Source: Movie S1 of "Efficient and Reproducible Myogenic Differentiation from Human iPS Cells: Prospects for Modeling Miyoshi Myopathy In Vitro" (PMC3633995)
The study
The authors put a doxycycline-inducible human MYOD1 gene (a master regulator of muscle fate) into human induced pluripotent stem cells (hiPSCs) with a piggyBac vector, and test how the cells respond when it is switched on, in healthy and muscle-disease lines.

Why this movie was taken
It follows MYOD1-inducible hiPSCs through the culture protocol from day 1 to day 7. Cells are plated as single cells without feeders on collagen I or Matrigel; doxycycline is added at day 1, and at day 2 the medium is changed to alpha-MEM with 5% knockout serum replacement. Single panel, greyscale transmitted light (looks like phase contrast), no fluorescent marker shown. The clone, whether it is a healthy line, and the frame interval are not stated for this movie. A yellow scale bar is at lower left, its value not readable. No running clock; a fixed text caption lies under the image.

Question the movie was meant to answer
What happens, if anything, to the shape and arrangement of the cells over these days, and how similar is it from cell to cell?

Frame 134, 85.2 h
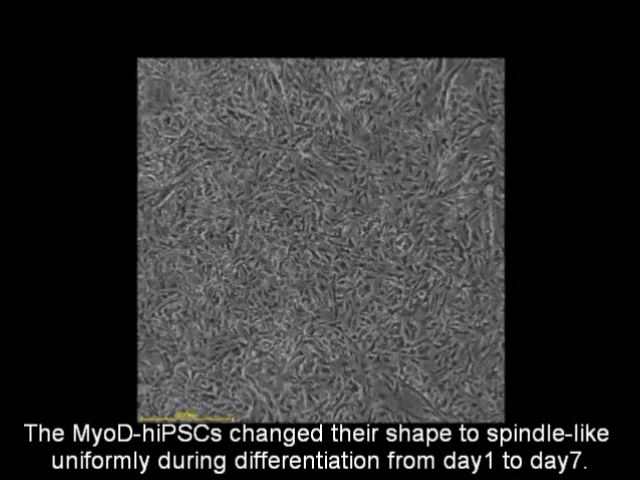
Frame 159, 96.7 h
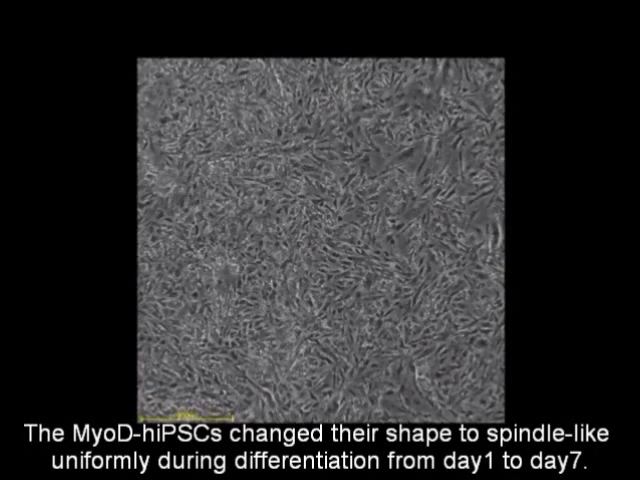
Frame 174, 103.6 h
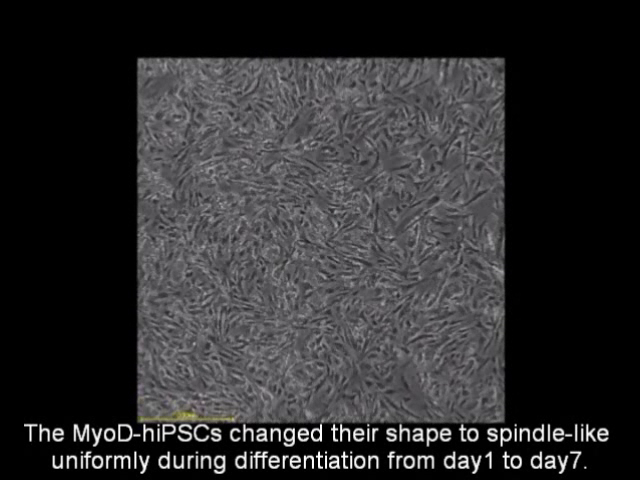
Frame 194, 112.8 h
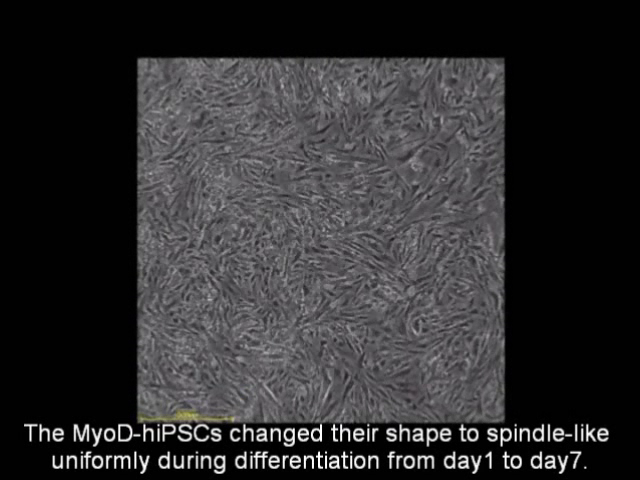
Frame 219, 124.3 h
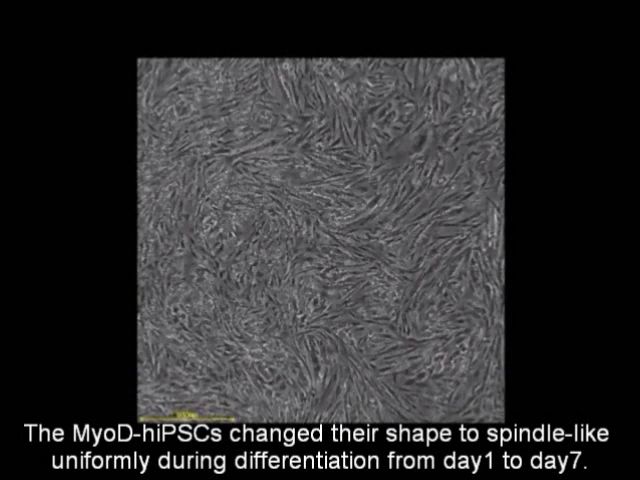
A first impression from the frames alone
Shape conversion is delayed, then accelerates together with alignment. Seen: cells stay mostly short for about 60 h after doxycycline, then elongation and local order rise together between about 97 and 124 h, in a layer that had been nearly closed since about 58 h. The notes' measurements put about a fifth of the shape change before 85-90 h and about three quarters by 124 h. Established: myogenic transcription starts within a day or so in a related inducible line, and elongated cells at high density align by contact. Inference: gradual MYOD1 output may have to push cells past a threshold aspect ratio, after which neighbours reinforce elongation (a collective, nematic-like transition) instead of each cell changing independently. Refocusing exaggerates parts of the rise but does not account for the difference between sharp views.

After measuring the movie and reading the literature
Future muscle cells lengthen and align late
In the one filmed field, human stem cells with a muscle gene switched on stayed short in a packed layer for about two days, then lengthened and lined up over the next two to three days, a delay that matches the paper's own muscle-gene measurements; whether neighbours help each other lengthen was not testable here.

The tests that would decide the first reader's explanation, sparse against packed cells, a culture without doxycycline and fixed focus, cannot be run on this material. All counts come from one field of one movie.

What is seen: the cells close the field by about 56 h on the supplied clock and remain short and disordered. Median aspect ratio has made 17% of its change by 88 h and 71% by 124 h, agreeing with the first reader. Order increases over the same period. Raw coherence appeared to lag elongation, in 12 of 16 tiles, but that measure has a noise floor. Corrected for it by hand, the whole-field order curve nearly overlies elongation, and another order measure reaches half at about 102 h (values). I therefore do not claim a sequence; 'together' stands.

The acceleration is weaker than described. The 10-90% rise takes two to three days. Refocusing steps supply about a third of the measured change, and with them removed elongation climbs almost steadily. Images of matched sharpness still differ, so the rise itself is real. The clock is uncertain: 168 distinct images suggest hourly frames, shifting events later by 10-16 h.

What is untested is the cause. Better-ordered tiles did not later lengthen more at any of three lags, while longer tiles later gained order at two of three. The intervals are wide, and elongated objects are commoner in ordered regions at all eight times checked, increasingly so, although alignment inflates the shape measure. Reinforcement by neighbours is unsupported, not excluded.

The source offers a simpler reason for the delay. OCT3/4 stays high to day 3 and falls by day 5, endogenous MYOD and MYOGENIN climb between days 3 and 7, and MHC-positive fibres need about five days of doxycycline. The transgene's reporter is highest a day after doxycycline, which does not fit gradual transgene output. Against a uniformly slow programme, CK-M is already full at day 3, and one panel shows elongated cells after 24 h. POU5F1 silencing in another system yields elongated cells at day 4-5.

The nearest paper, on similar MYOD1-hiPSCs, already reports MYOG, then MHC, then aligned cells by day 7; rising order is known in primary myoblasts. The source says only that cells became spindle-like uniformly. What remains new is finer timing in one field. The likely reading, inferred, is an intrinsic muscle programme with ordinary packing of lengthening cells.

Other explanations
1. Collective nematic-like transition with neighbours reinforcing elongation (about 15%). For: elongation and floor-corrected order rise together; the raw order curve accelerates; elongated objects are commoner in the better-ordered third at 8 of 8 times checked (0.594 v 0.342 at 123 h), with the gap growing from 0.321 v 0.187 at 67 h. Alignment inflates measured aspect ratio, so this growth is not proof. Against: 0 of 3 lags show order predicting later elongation, but the intervals are wide (e.g. -0.36 to 0.38), so a moderate effect is not excluded; the rise is broad; layer closure precedes the main rise by about 40 h. The trigger proposed, 'gradual MYOD1 output', does not fit the transgene, whose mCherry proxy is highest at d2, 24 h after Dox; endogenous MYOD1 is gradual.
2. Focus artefact as the whole cause (below 5%). It supplies about a third of the rise and may create the apparent acceleration of elongation; matched-sharpness and within-epoch rises remain.
3. Crowding or medium change without MYOD1 (about 10%). For: gaps close from about 56 h and medium changes at d2. Against: no-Dox cells lack MHC and myogenic transcripts, but no no-Dox phase time course was found, so shape without Dox is untested.
4. An already spindle-shaped minority taking over (about 5%). A few long cells are visible early; 70-90% MHC+ (Fig 3c) argues against it; cells were not tracked.

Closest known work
Nearest: PMC10213064 (opened): MYOD1-hiPSCs, Dox from day 2; MyoG first at day 3, MHC around day 5, aligned myotube-like cells by day 7, morphology changing gradually. Same delay and late alignment; day-level images, no measurement of order. What is left as new is only a finer (about hourly) quantification, in one field, of when elongation and order rise.
PMC3633995 (opened, source): same movie and matching molecular delay; shape kinetics and order not measured.
PMC5775307 (opened): MYOD1 mRNA in hPSCs; POU5F1 knockdown permits conversion, elongated cells at day 4-5, with a movie. Same idea of a pluripotency brake; different delivery, no order measurement in the passages read.
PMC4642533 (opened): tet-MyoD hiPSCs, muscle transcripts up from day 4; no shape kinetics in the passages read.
PMC13594122 (opened): primary myoblasts as an active nematic, order rising gradually as elongated myotubes form. Same rise of order; committed myoblasts, ECM/defect focus.
PMC5493932 (not opened, abstract only): E. coli alignment attributed mainly to aspect ratio.

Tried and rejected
My own earlier claim that order lags elongation: later in 12 of 16 tiles on raw half-times, but whole-field floor correction nearly removes it and the square-root pair correlation reaches half at about 102 h, as early as elongation; withdrawn. Registration: negligible drift, so no stage jump. Regression on sharpness changed little, but step removal showed refocusing supplies about a third of the rise. Sharp onset: hinge fits (83-93 h) not better than a smooth logistic in any of 4 measures. Order driving later elongation: 0 of 3 lags, wide intervals; reverse direction 2 of 3. Right-then-left: true as a half-field average only. Scale bar not legible. Other movies unsuitable. Searches found no published elongation-versus-order time course in MYOD1-hiPSCs among the hits; a limited search, not proof of absence.

